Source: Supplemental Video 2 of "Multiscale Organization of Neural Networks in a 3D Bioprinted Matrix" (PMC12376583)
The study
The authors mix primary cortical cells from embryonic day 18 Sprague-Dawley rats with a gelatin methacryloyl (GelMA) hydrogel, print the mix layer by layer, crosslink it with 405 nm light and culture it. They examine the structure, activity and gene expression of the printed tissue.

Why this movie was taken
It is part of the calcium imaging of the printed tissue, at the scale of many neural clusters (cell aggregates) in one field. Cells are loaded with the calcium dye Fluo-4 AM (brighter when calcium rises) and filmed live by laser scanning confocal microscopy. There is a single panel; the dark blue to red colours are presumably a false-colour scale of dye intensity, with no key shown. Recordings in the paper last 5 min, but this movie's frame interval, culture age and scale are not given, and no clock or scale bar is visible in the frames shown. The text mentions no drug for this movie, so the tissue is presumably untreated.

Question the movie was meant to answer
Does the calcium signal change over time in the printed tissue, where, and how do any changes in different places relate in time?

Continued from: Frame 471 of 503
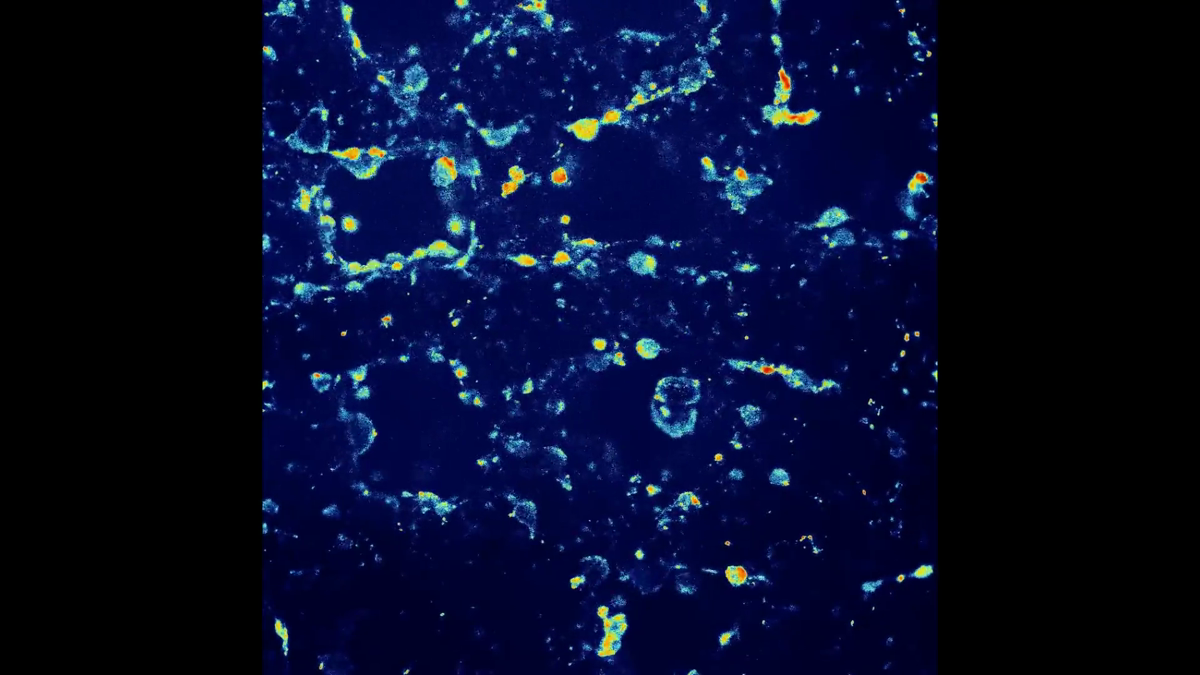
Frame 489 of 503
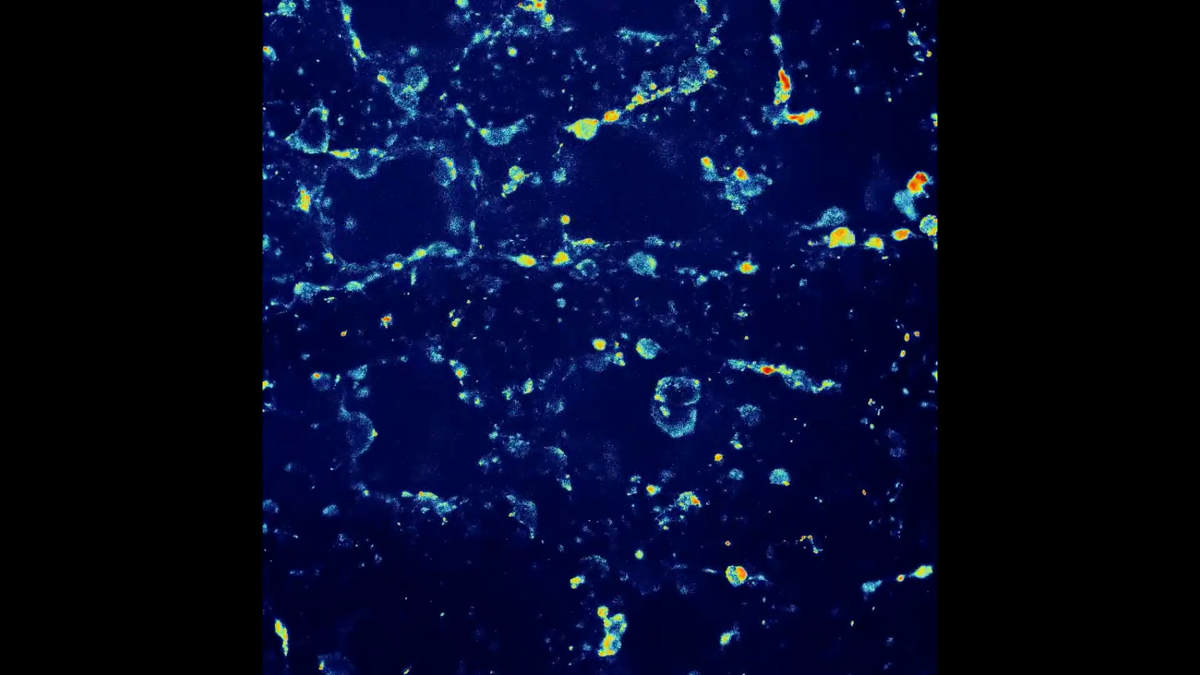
A row of cells at the right-hand edge of the field now fires together while the upper, central and lower cells stay at baseline, so the tissue probably holds at least a third locally coupled group. These cells are faint at frame 486 and strongly raised at frame 489, along with a small cell on the far right of the central strand. That partner suggests excitatory links running along the strand, but the order of onset is unresolved and this may be the early phase of a wider burst.

The upper cells meanwhile clear their calcium without re-igniting the lower group. The round cell beneath the oblique strand falls sharply by frame 474, whereas a rounded cell inside the upper-left gap stays high then and fades by about frame 480, again suggesting differences in buffering or in how long cells kept firing. The short central process fires alone around frame 474 and is quiet by frame 477, consistent with its independent excitability.

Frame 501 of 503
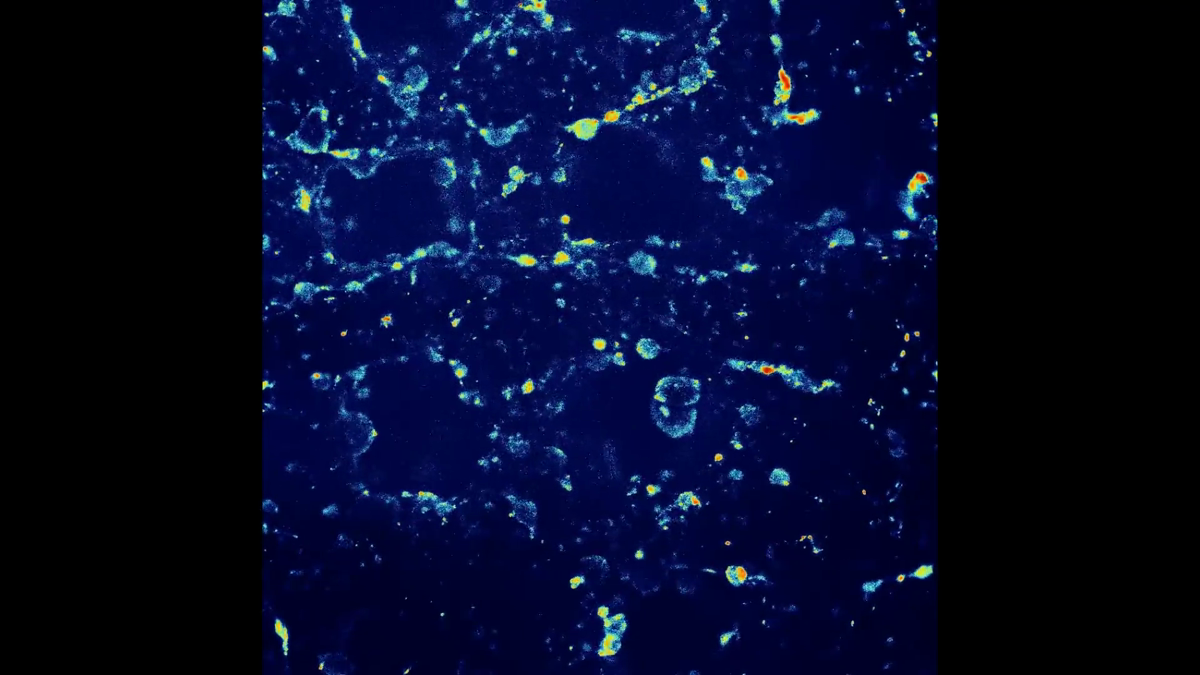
The right-hand group's burst stays small, but part of the upper assembly fires in the very next acquired image, at frame 491. Calcium is up in the large cell on the oblique strand, the round cells beneath it, the curved cell above the upper-left gap and a short stretch of that gap's upper border, then drops by more than half by frame 495. The right-hand row may have recruited them through a sparse connection, but the left and middle central strand stays at baseline, so coincidence is possible.

These upper cells fired only about 20 frames earlier, at frame 471. Some synapses there probably recover quickly, and the smaller extent would fit incomplete recovery elsewhere.

Clearance differs within the right-hand row: a small middle cell and the edge cell lose almost half their rise by frame 491, while the large cell stays high then and declines afterward, perhaps through greater buffering or longer firing. The oblique central process fires alone again at frame 494, 20 frames after its last transient, and a small cell between the lower gaps rises around 499. The lower assembly stays quiet, so loosely linked groups remain the best reading.

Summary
The printed cortical tissue is spontaneously active: mostly young neurons, probably, fire in coordinated bursts separated by local transients. The file holds 201 acquired images, each shown for two or three frames. Recurrent glutamate synapses probably drive the bursts; afterwards calcium roughly halves per image in the lower cells and is nearly gone within about 12 frames. The lower group, with many central cells, bursts at frames 69, 119, 234–236, 309, 391 and 466. Smaller events at 141 and 266–269 involve a core between the lower gaps. At 174–176 upper strands light up one image before other upper and many central cells. Upper cells burst alone at 414; the upper-left gap's borders fire at 471, two images after the lower group. A right-hand row fires at 489, part of the upper assembly one image later. Most cells return to a baseline like frame 1, so there is no obvious rundown. Loosely linked excitable groups, each with its own recovery, fit best; neuronal identity and synaptic drive are inferred.

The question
The movie answers this partly. Calcium clearly changes over time, in many cells across the field, while most of the brightest bodies stay constant. Within a group, changes usually start in the same acquired image. Group membership is stable: the bursts at 69, 119, 391 and 466 recruit largely the same cells, and those at 414 and 471 recruit none of them. Between groups, timing varies: central cells join the upper ones at 174–176, lower and upper cells fire apart at 391 and 414, and a two-image lag separates 466 from 471. Within the lower group, a core leads by one image at 234 and again at 266. Early and late cells there lie at similar heights, so scan order cannot easily explain it; the 174–176 order could be a scan effect. Initiators remain unclear, and cause cannot be separated from coincidence. The image interval is not given. If the file covers one of the paper's 5 min recordings, each image lasts about 1.5 s, too slow to follow synaptic spread, and bursts come roughly every 15–50 s.

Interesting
1. The upper and lower assemblies fire apart, but central cells that usually join the lower group fired with the upper cells at 174–176. The centre may bridge them, with coupling that depends on where a burst starts and how recovered the cells are. Sure of the grouping, unsure of the mechanism. Faster recordings, local stimulation, and glutamate receptor blockers or a cut between groups would test it.

2. A short oblique process near the centre fires 22 times, every 18–28 frames (mean about 23), without a visible reset by bursts. A vertical process above the lower gaps fires ten times, about every 48 frames. Both look like pacemakers, though whether developing neocortical neurons have this property is unsettled (PMC4877528), and a glial cell or an input outside the focal plane is possible. Sure of the regularity, unsure of the cause. Check whether it persists under synaptic blockade, then identify the cell and block persistent sodium current or HCN channels.

3. The double-ringed structure's upper ring signals apart from the broad bursts (around 84, 356 and 429, weakly near 153), whereas its lower ring brightens during two bursts (176, 466). It may contain cells with different inputs or a glial component. Sure of the difference, unsure of cell type. Staining for neuronal and astrocyte markers, and depleting ER calcium, would help.

